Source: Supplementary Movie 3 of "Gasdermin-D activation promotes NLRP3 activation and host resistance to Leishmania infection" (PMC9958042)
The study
The authors infect mouse bone marrow-derived macrophages with Leishmania parasites and examine the pore-forming protein Gasdermin-D, plasma membrane permeability, host cell death and inflammasome activation.

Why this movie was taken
It is the infected condition of a three-movie set; the companions show uninfected macrophages and macrophages treated with nigericin (positive control). The cells are wild-type C57BL/6 macrophages, pretreated for 4 h with LPS (100 ng/mL), then infected with L. amazonensis at 10 parasites per cell. Grey is phase contrast. Red is propidium iodide (5 μg/ml, in the medium throughout), a nucleic acid dye that intact membranes exclude, so red staining reports entry through a permeabilised membrane. No fluorescent label on the parasites is stated for this movie. Single panel, 40x objective, one image every 10 min for 20 h; the printed clock runs from 00:00:00 to 20:00:00. No scale bar is visible in the first and last frames.

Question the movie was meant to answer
Do infected macrophages take up propidium iodide over 20 h, when and how strongly, and do they die?

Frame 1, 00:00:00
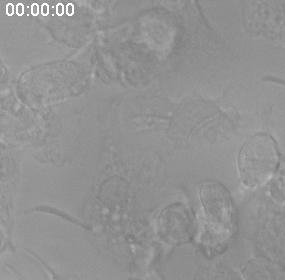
These are bone marrow-derived macrophages, phagocytes that engulf Leishmania into vacuoles where the parasite can survive. From other work, LPS priming through TLR4 and NF-κB raises NLRP3 and pro-IL-1β. A second signal can then assemble the inflammasome and activate caspase-1, which cleaves Gasdermin-D, and its N-terminal fragments form pores in the plasma membrane. Such pores pass ions, IL-1β and small dyes, but the cell's fate depends on how many form and how long they last: brief pores can be removed and the membrane restored (PMC12501301), so permeability and death can separate. The movie tests this: propidium entering through an opened membrane should light up nucleic acids, while phase contrast shows whether the cell swells, collapses or carries on.

No macrophage shows propidium at the start, as expected of closed membranes, but contrast is poor, so faint staining could be missed. Most are thinly spread and adherent, some joined by processes; a few are rounder and more refractile, which without staining does not indicate death. One flat cell shows its nuclear outline beside a cluster of round vesicles, which could be endosomes or lipid droplets. The slender, curved bodies beside the cells are probably promastigotes still outside, though they carry no label. Internalised parasites cannot be identified with confidence yet.

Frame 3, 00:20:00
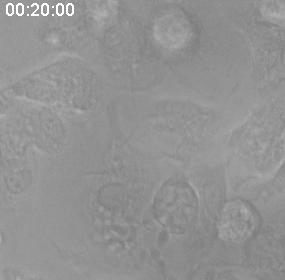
The macrophages are actively reshaping and moving, and no cell shows dye at 20 min. That fits membranes still closed after LPS priming and early parasite contact, although low contrast limits how much weight the absence can carry. One macrophage goes from an oval to a tapered wedge, as expected if actin drives protrusion at one end while myosin retracts the other. Near the opposite margin, a broad, ruffled sheet now lies where a compact oval cell sat, probably the same cell spreading, though ten-minute gaps make that identity uncertain. A third macrophage has rounded and become refractile without visible dye, which fits loosened adhesion better than lysis.

The slender body beside the vesicle-rich cell is gone by 10 min, and similar bodies appear elsewhere, so swimming away explains it as well as engulfment does. That cell's vesicles have rearranged around a pale, elongated profile, possibly an ingested parasite in a phagosome, but without a label this remains a guess.

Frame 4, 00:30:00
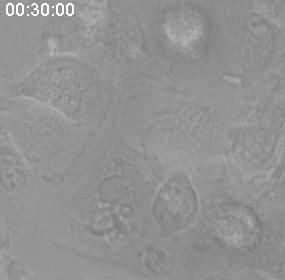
The macrophages keep remodelling and still show no propidium at 30 min, so shape change brings no detectable membrane opening. The wedge-shaped macrophage keeps its narrow end but spreads into a broader body, as expected if actin pushes its margin outward. The oval cell has drawn into a teardrop, probably through local adhesion and cortical tension. The refractile rounded cell near it looks somewhat broader and less bright, which would suit partial re-spreading, although a slight focus change could contribute. It shows no dye, which argues against lysis, though only weakly while contrast is this low.

A bright, slender body now lies close to a macrophage margin where none was visible ten minutes earlier. It is probably a promastigote that swam or settled there; its proximity alone does not show attachment or uptake. In the vesicle-rich cell, the compartments have rearranged again and the elongated profile is no longer clearly recognisable, so this frame does not strengthen the phagosome guess.

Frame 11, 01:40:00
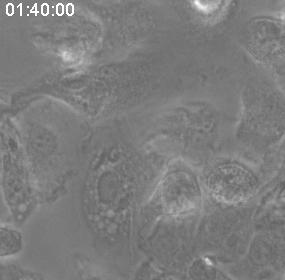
The macrophages show no propidium through 1 h 40 min, even as they crawl, contract and re-spread, so this remodelling looks like cytoskeletal work by living cells. The nigericin-treated companion also shows no dye up to this time, so the shared blank does not prove that every membrane was closed. The teardrop macrophage rounds up by 1 h 20 min, then regains tapered extensions by 1 h 40 min; such reversibility fits a cycle of adhesion and contraction, not pyroptotic swelling. Its rounded neighbour stays compact and granular, shifts toward it and becomes oval, which supports loose adhesion over lysis. The wedge-shaped macrophage flattens and lengthens.

In the vesicle-rich macrophage, the large clustered vesicles give way to smaller ones spread around the nucleus, probably through microtubule-based transport with some fission or shrinkage. A slender body lies along this cell's margin at 1 h, and elongated, then curved profiles occupy the same end from 1 h 20 min. That strengthens the case for parasite uptake, although promastigotes lying on the surface would look similar.

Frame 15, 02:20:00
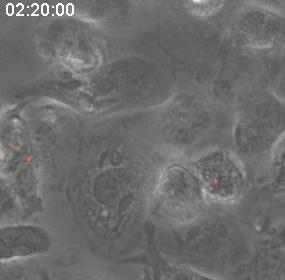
Propidium now marks nucleic acid at a few small spots, but no macrophage shows the nucleus-wide staining expected when its membrane opens widely. The compact granular macrophage gains a faint signal at 1 h 50 min that becomes a brighter focus by 2 h 10 min and then persists. Cells near the opposite margin carry two more foci. The first dye in the nigericin companion appears at this same time, as contrast improves, so 1 h 50 min may be when staining became recordable, not exactly when it began. That companion also supplies the picture of lysis: a rounded cell filled with dye, quite unlike these spots. Uninfected macrophages show none at this stage, which links the spots to infection. Limited Gasdermin-D permeability could admit some dye, but such confined signal may instead mark dying parasites, inside or on the macrophages, or engulfed debris.

The granular macrophage keeps its cell body and changes from round to angular without ballooning, which argues against lysis so far. Its neighbour, the former teardrop cell, rounds, spreads and rounds again without dye. The vesicle-rich macrophage also stays unstained, while elongated profiles persist beside its nucleus through these shape changes, modestly strengthening the case for ingested parasites.

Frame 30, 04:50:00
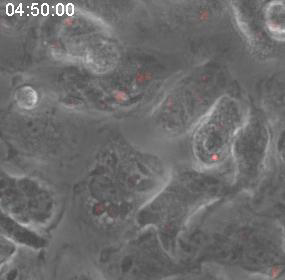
More macrophages now contain propidium, and the stained area grows several-fold at about 4 h 30 min, but as scattered spots while their nuclei stay unstained. This points to stained bodies held in compartments more than to a widely opened plasma membrane. The granular macrophage carries its focus at one end as it moves and changes from angular to oval to elongated, without ballooning, so the focus is inside it or firmly attached.

The vesicle-rich macrophage holds one dark, rounded body beside its nucleus that stains from about 3 h 10 min in most frames; by 4 h 40 min there are two, while the nuclear outline remains clear. Two flat cells gain several foci, mostly from 4 h.

Stained parasites also seem to be arriving from outside. At 4 h 10 min two tapered, stained bodies lie beside macrophages for a single frame, and at 4 h 40 min a stained streak reaches the vesicle-rich cell's margin, with a new stained body on that side of the nucleus by 4 h 50 min. Some promastigotes therefore probably lost membrane integrity before uptake. L. amazonensis metacyclic cultures are known to include dying promastigotes (PMC2684641). Dye entering by endocytosis, or through sparse Gasdermin-D pores, remains possible. None of these tracked cells lyses; they keep crawling and reshaping.

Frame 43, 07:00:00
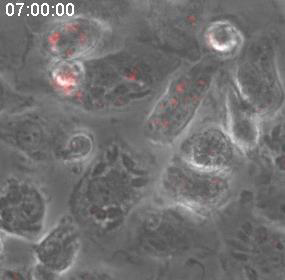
The infected macrophages keep accumulating propidium in separate compartments, while their nuclei still lack the broad staining expected from a widely opened plasma membrane. One flat cell, from here the many-foci macrophage, gains more and brighter foci from 5 h 10 min and carries them as it narrows into a spindle, which supports dye bound inside phagosomes or endosomes. A macrophage between two stained cells is the exception to watch: it stretches over stained clusters at 5 h 20–30 min, rounds up by 5 h 40 min already strongly and patchily stained, then its signal fluctuates through 7 h. It may be dying or a phagocyte loaded with stained debris, since its nucleus cannot be made out.

Several neighbours round up by 6 h 40 min, and at least some re-spread by 7 h without nuclear dye, so rounding remains reversible. The granular macrophage keeps its focus until 5 h 50 min, with a second one from 5 h 30 min, then shows only weak specks from 6 h; shedding, degradation or a focus shift could explain this.

A stained, tapered body rests on a neighbouring flat macrophage at 5 h 40 min, again suggesting parasites that are damaged when they meet the cell. In the vesicle-rich macrophage, dark elongated bodies stand out around the nucleus. Most lack dye, so they are possibly intact parasites, while the dye-marked bodies may be damaged ones.

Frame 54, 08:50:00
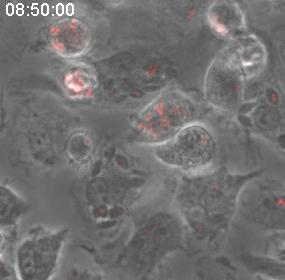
The macrophages still gather propidium in compartments rather than across their nuclei, so none shows the staining expected from a widely opened membrane. The best clue is in the vesicle-rich macrophage: the dye-marked bodies beside its nucleus persist, and one elongated body on the opposite side, faintly stained on and off since about 4 h 50 min, carries dye steadily from 8 h while its neighbours and the nucleus stay clear. A similar body beside another macrophage's clear nucleus carries a bright spot by 8 h 40 min. This selectivity suggests that individual parasites have failed membranes while others beside them are intact. They may have lost integrity inside phagosomes or been engulfed already damaged, and their identity remains unproven.

The many-foci macrophage shortens from a spindle to a broad body as its foci crowd together, probably through contraction and vesicle traffic. A rounded neighbour with a small focus re-extends by 8 h 50 min, again favouring reversible detachment. A refractile macrophage gains strong one-sided signal after 7 h, and the compact stained cell persists without ballooning; either could be debris-laden or dying, because their nuclei are not resolved.

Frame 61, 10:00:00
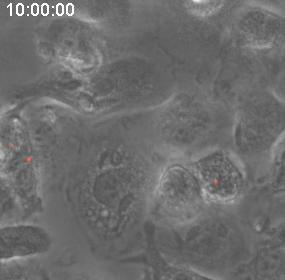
From 8 h 50 min to 9 h 50 min, the macrophages keep propidium in compartments while their resolvable nuclei stay clear, so no wide membrane opening is evident. The many-foci macrophage repeatedly broadens and contracts around its foci. The vesicle-rich macrophage retains its dye-marked bodies. Beside another clear nucleus, a rosette of dark, tapered bodies stays mostly unstained, possibly intact parasites sharing a vacuole. The faster change is near the refractile macrophages: a spread cell edge withdraws by 9 h 10 min, leaving a thin process, while one refractile cell contracts, then appears as a smaller, faintly dyed ring by 9 h 50 min. It could be dying or detaching.

The 10 h image carries no biology of its own: it is the 2 h 20 min image again, with the same angular granular macrophage and its one focus. The sudden loss of dye should therefore not be read as repair, clearance or recovery.

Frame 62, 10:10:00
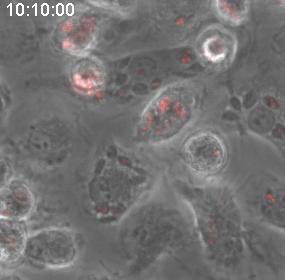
The infected macrophages again hold propidium in separate compartments at 10 h 10 min, continuing directly from their state at 9 h 50 min, so the biological course is unbroken across the repeated 10 h image.

The clearest evidence is in the macrophage with the rosette: its nucleus, with a visible nucleolus, excludes the dye, while one tapered body beside it is stained, another faintly so, and several are clear. If these are parasites, each has its own membrane state: the stained ones either failed one by one inside phagosomes or were taken up already damaged. A widely open host membrane should have stained the nucleus as well. The vesicle-rich macrophage shows the same mixture around its unstained nucleus.

Near the rosette, the shrunken refractile cell keeps a bright, condensed core with only weak dye inside a paler rim. It may be dying or a detached, rounded cell, but it lacks the strong nuclear staining expected of lysis.

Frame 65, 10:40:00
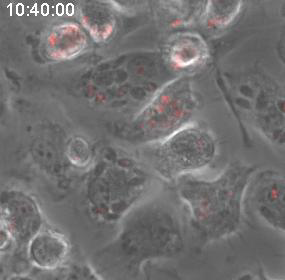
The infected macrophages still keep propidium mostly in compartments, and two cells flagged as possibly dying now look less alike. The compact, stained cell elongates and slides off its neighbour by 10 h 40 min, with its dye confined to one edge and its centre clear. Such movement argues against lysis and favours a live phagocyte loaded with stained material. Two foci stay with the uncovered neighbour, so they were probably its own; most of its dark oval bodies remain unstained.

That neighbour's nuclear outline contains a small, steady propidium spot, already present at 10 h 10 min, so the nuclei were not all strictly clear. Nucleolar RNA labelled by limited dye entry could explain it, as could an overlying stained body.

The shrunken refractile cell shifts and its core gains dye, strengthening the case for dying, although it now covers another macrophage's focus, which may add signal. The granular rounded macrophage spreads again, with weak dye, so its rounding was reversible.

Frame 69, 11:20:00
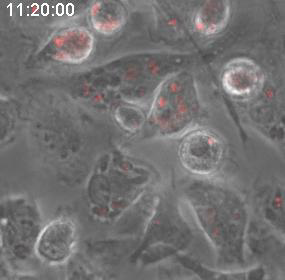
The infected macrophages still show no nucleus-wide propidium, and moving cells resolve an earlier ambiguity. As the shrunken refractile cell shifts away after 10:40, a bright focus stays behind in the flat macrophage beneath it. The stronger staining I took as support for dying therefore came at least partly from that macrophage; the refractile cell's own core remains only weakly stained, so its fate is open.

The granular macrophage withdraws its spread edge and becomes a sphere by 11:10, probably by loosening adhesion under cortical tension. Its dye stays in one peripheral focus and its darker centre remains clear, unlike lysis. A heavily stained macrophage changes shape and puts out a tapered process by 11:20, favouring a live, debris-laden phagocyte.

The flat macrophage with the nuclear-region spot stretches out while that spot becomes broader and patchier. Limited nuclear entry remains possible, but so does an overlying stained body. Other macrophages keep dye in discrete bodies as they reshape.

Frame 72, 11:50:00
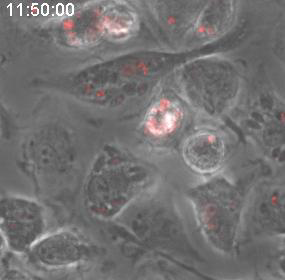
The infected macrophages show that rounding up is reversible even in a cell I had flagged as possibly dying. The shrunken refractile cell stays spherical with a weakly stained core through 11:40, but by 11:50 a broad, flat macrophage with no obvious dye lies almost where it was. This is probably the same cell re-spreading through new adhesion and actin-driven protrusion, so the earlier dying reading now looks wrong, though a ten-minute gap leaves its identity unproven.

The many-foci macrophage does the opposite. It retracts its edges from 11:30 and becomes a compact, refractile body by 11:50, its stained bodies crowded around a darker centre. Its summed signal rises between three- and fourfold from 11:20. Stacking makes foci look brighter but should not add that much dye, so new entry is likely, and early death remains possible. The small oval cell touching it at 11:30 is no longer distinct by 11:40, which could mean engulfment, flattening or overlap.

In the flat macrophage, the faint spot inside the nuclear outline spreads into a rounded patch by 11:50 while the cell stays spread. Dye that first marked the nucleolus now seems to reach more of the nucleus, as expected from limited entry through the plasma membrane.

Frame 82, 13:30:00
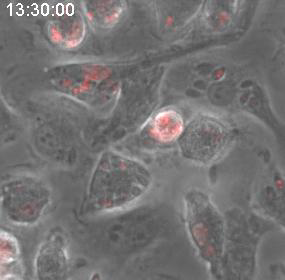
The infected macrophages still separate shape change from membrane opening, but one cell shows a steady gain of propidium in its nuclear region. In the flat macrophage the rounded patch, already nucleus-sized at 12:00, roughly doubles in brightness by 13:30. Some of the late rise comes from a neighbouring stained cluster that merges with it from 13:00. The cell stays spread, with discrete bodies beside the patch. Because the signal began at the nucleolus and filled the nuclear outline, slow limited entry explains it better than stained vacuoles crowding over it. A second spread macrophage has a similar nucleus-sized patch from 12:00, brightest when that cell contracts at 13:00. Nuclei stain in the same graded way in nigericin-treated companion cells that have not burst.

The many-foci macrophage has not re-spread in 100 min. It keeps a tapered foot for much of that time, and dye now covers most of its body, so early death looks more plausible, though it has not ballooned.

The granular sphere flattens, elongates and compacts again with only weak dye. The unstained re-spread macrophage contracts by 12:20 and spreads again by 13:00, supporting its viability. The rosette macrophage has crawled inward with a clear nucleus, one strongly stained body and several unstained ones.

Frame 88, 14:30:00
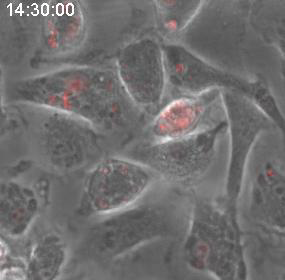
The infected macrophage I suspected of dying is re-spreading, so carrying dye across most of its apparent area did not mean losing function. It loosens briefly at 13:40, exposing separate stained clumps, and rounds up again by 14:00. From 14:10 it extends a margin, and by 14:30 it is an oval body with a thin skirt. Its signal breaks into patches as it flattens, yet its summed dye stays near the level reached after 11:50, so the earlier gain was real entry as well as stacking. Probably adhesion and actin protrusion have resumed, which lysed cells could not sustain. Its granular neighbour likewise goes from compact at 13:40 to spread, with a tapered process by 14:30.

In the flat macrophage the stained cluster moves off the nucleus from 13:40. That leaves a rounder, diffuse patch that is dimmer at first and brighter by 14:30, above its 12:00 level. With the overlap gone it still fills a nucleus-like outline, which strengthens the case for limited nuclear entry in a spread, living cell. The rosette macrophage's nucleus still excludes dye at 13:50; later, the cell narrows into a spindle, its stained body persisting but its nucleus no longer clear enough to judge.

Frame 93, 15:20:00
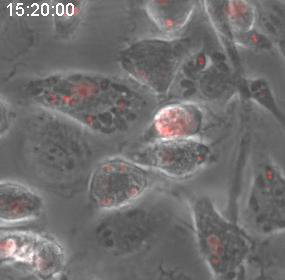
The rosette macrophage re-spreads from its spindle shape by 14:50, and its nucleus still excludes propidium, so its narrowing was reversible and its membrane has not opened widely. One dark body beside the nucleus keeps its dye and turns within a pale crescent, while the surrounding oval bodies stay largely unstained. The crescent is probably the lumen of a vacuole, which strengthens the case for a single damaged parasite held among intact ones.

The many-foci macrophage's recovery was brief: it thins at 14:40, leaving a separate clump in its skirt at 14:50, then becomes a densely stained sphere by 15:00. At 15:20 a smooth, unstained bulge shows at one side. This could be renewed protrusion or a bleb, so I was too quick to dismiss dying at 14:30; its fate is open again.

The vesicle-rich macrophage, flat for most of the movie, draws in its margins into a rounded triangle, with its stained bodies now arranged around a darker centre. In the flat macrophage, the nucleus-like patch persists without clear growth while the chain of foci disperses and dark oval bodies cluster at one end. Its granular neighbour shows a faint central patch and one peripheral focus.

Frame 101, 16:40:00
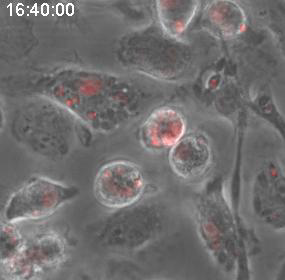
The vesicle-rich macrophage, tracked from the start, now rounds up and takes in more dye. It contracts to an oval by 15:50 and to a sphere by 16:30. Diffuse signal joins its discrete foci from about 15:30, and its summed dye more than doubles in the next hour. Loss of adhesion thickens the cell and hides its nucleus, but crowding alone should not add dye, so entry through its plasma membrane has probably increased.

The rosette macrophage gives the best evidence yet that its stained body sits in a fluid-filled vacuole. The pale space beside the body enlarges by 15:50, narrows at 16:10, is broad at 16:30 and becomes a thin surround by 16:40, while the body turns within it. Fluid exchange, vacuole fusion or rotation could explain this. The nearby nucleus shows little or no propidium, so damage still appears confined to that body, probably a parasite.

The many-foci macrophage's bulge becomes a tapered foot at 15:50–16:00 and is then withdrawn, making protrusion likelier than a terminal bleb. By 16:40 the cell is spherical, with dye patchy around a darker centre and no ballooning. Its granular neighbour rounds up by 15:50, whereas another macrophage rounds and then re-spreads.

In the flat macrophage the nucleus-like patch brightens by about 40%, supporting slow nuclear entry.

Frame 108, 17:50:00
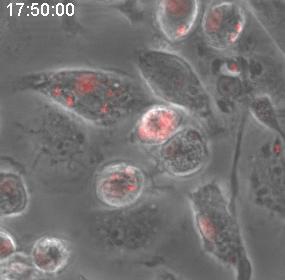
The infected macrophages still move and reshape without lysing, but a recurring pattern makes limited dye entry more plausible. Several, including the flat macrophage, its granular neighbour, a second spread macrophage and a rounded cell, each hold one diffuse propidium patch apart from any bright foci. One patch per cell would suit weakly stained nuclei, perhaps from a few transient pores, though stacked vacuoles remain possible in the rounded ones. The flat macrophage's patch holds steady until 17:40, so entry is slow and not surging.

The vesicle-rich macrophage stays spherical for the whole interval, with bright foci around its rim and diffuse dye between them. It is the first well-tracked cell to round up without re-spreading within an hour, so stress or early death is a real possibility, yet it neither swells nor fills evenly with dye as lysed nigericin-treated cells do.

The rosette macrophage contrasts with them: its nucleus has little or no dye and a visible nucleolus. Its stained body stays against the pale vacuole as that compartment shifts away from the nucleus's side, while two unstained bodies lie across the nucleus by 17:40. My suggestion that the whole rosette shared one vacuole now looks wrong; these parasite-like bodies probably occupy separate compartments.

The many-foci macrophage stretches, separates its foci, then compacts around a darker centre, again favouring survival.

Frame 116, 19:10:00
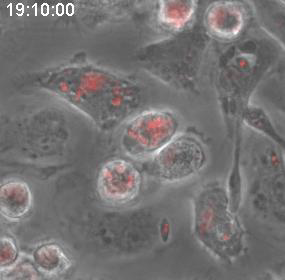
The infected macrophages keep moving without lysing, and a free, propidium-stained spindle is now clearly followed outside the cells. It appears by 18:30, then shifts and turns among the cells, ending beside an unstained flat macrophage. Its size and tapered shape suit a promastigote with a failed membrane, like the briefer stained bodies seen beside macrophages from 4 h 10 min. Parasites can therefore stain before any uptake, so foci inside phagosomes are likely damaged parasites, some already damaged when engulfed, though none carries a specific label.

The vesicle-rich macrophage stays spherical and its summed dye rises by about a third from 18:00 to 19:00 with little change in shape, so new entry explains it better than thickening. The flat macrophage's nucleus-like patch also brightens slightly. By contrast, the unstained macrophage beside the many-foci cell rounds up at 18:00, showing a faint patch, and re-spreads by 18:20 as the patch breaks into weak specks, so thickening can make faint dye conspicuous in briefly rounded cells.

The rosette macrophage's nucleus, clear for most of the movie, shows faint central signal at 18:10 that is strongest at 18:40 and weaker but present at 19:10, suggesting slight nuclear entry. Its stained body shifts around the swollen vacuole. The many-foci macrophage flattens by 19:10, exposing an unstained lobe, which again favours survival.

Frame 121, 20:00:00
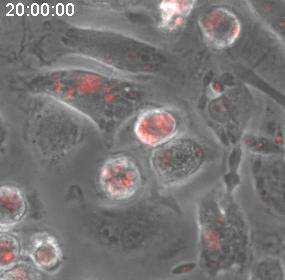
The infected macrophages end the 20 h mostly still moving and reshaping, without a widespread lytic collapse. Their propidium gain is gradual and patchy, fitting stained bodies in compartments plus low-level nuclear entry in some cells. The flat macrophage's nucleus-like patch is now nearly twice as bright as at 14:30, in a cell that remains spread.

The vesicle-rich macrophage is the main exception among followed cells. It has stayed spherical since 16:30, with about twice the dye it held then, levelling off by 20:00. It may be dying slowly, but it has not swollen or filled evenly with dye.

The rosette macrophage's faint nuclear signal strengthens at 19:20–19:30 as the cell narrows, then weakens but remains near the nucleolus as it broadens. Limited entry could explain it, though thickening would intensify weak signal. Its stained body shifts around the vacuole, while nearby parasite-like bodies remain unstained.

The many-foci macrophage retracts again into a bright, compact body; its earlier recoveries favour reversible contraction, but its final fate is unknown. The free spindle touches a macrophage at 19:40, then separates, so contact did not lead to uptake. At the field edge, a cell with the strongest dye of the movie comes briefly into view at 19:20, and another refractile cell looks increasingly irregular; both could be dying.

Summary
Macrophages engulf Leishmania into vacuoles. In primed cells, Gasdermin-D pores can let small molecules through, but cells may repair or tolerate limited opening, so permeability need not mean death. These macrophages show no propidium through 1 h 40 min while crawling, rounding and re-spreading, although the nigericin companion is equally blank then, so the true onset is uncertain. Small foci appear from 1 h 50 min and multiply by 4 h 50 min and 7 h, mostly in discrete bodies beside clear nuclei. These are probably damaged parasites in phagosomes: tapered stained bodies lie beside macrophages from 4 h 10 min and a free one is followed from 18 h 30 min. The 10 h image repeats the 2 h 20 min image and does not show recovery.

From about 10 h the flat macrophage stains at the nucleolus and, by 12 h, across a nucleus-sized area that goes on brightening to 20 h, nearly doubling after 14 h 30 min. The cell stays spread. A second spread macrophage gains a similar patch. Most cells contract and recover, so rounding alone does not mark death, but the vesicle-rich macrophage becomes a sphere by 16 h 30 min, roughly doubles its dye and has not re-spread by 20 h.

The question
Yes, infected macrophages take up propidium, slowly and unevenly. Foci appear from 1 h 50 min, many cells carry them by 4 h 50 min, and the total keeps rising to 20 h. Much of this is in compartments and probably marks parasites. A smaller part is nuclear, in cells that remain spread, which suggests limited entry through the plasma membrane. Uninfected macrophages show no dye until about 17 h, when one cell fills and a few others gain faint spots. Nigericin-treated cells that lyse become evenly filled and much brighter, about ten of them by 20 h; other nigericin-treated cells show slow, dim nuclear staining much like the flat macrophage's. Most infected cells that can be followed survive, in line with published work on L. amazonensis in these macrophages, which found no pyroptotic lysis (cited in PMC13716562). A few rounded, stained cells, including the vesicle-rich one, may be dying. The movie cannot show that Gasdermin-D is responsible, and display settings may differ between movies.

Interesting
First, single parasite-like bodies stain while neighbouring bodies and the host nucleus stay dark, as in the rosette macrophage. Some parasites were probably dead or damaged before uptake, since stained spindles occur outside cells and L. amazonensis metacyclic cultures include dying promastigotes (PMC2684641); others may fail inside phagosomes. I am confident of the selectivity, less so of where damage occurs. Pre-staining the inoculum with a second viability dye, fluorescent parasites and a phagosome marker would test this.

Second, the flat macrophage's nucleus gains dye steadily for ten hours while the cell remains spread, so a few pores or ongoing repair may hold entry below the lethal level. I am fairly confident of nuclear staining, but not of the mechanism. A live nuclear marker with confocal imaging, Gasdermin-D knockout cells and ESCRT-III inhibition would test it.

Third, two contractions differ. The many-foci macrophage gains dye three- to fourfold as it rounds at 11 h 50 min, then partly re-spreads several times; the vesicle-rich one rounds once and stays round. Membrane stress, parasite load or weakened adhesion could set which way a cell goes, but two cells cannot decide it. Tracking many cells alongside calcium and adhesion reporters, with uninfected controls, would test it.

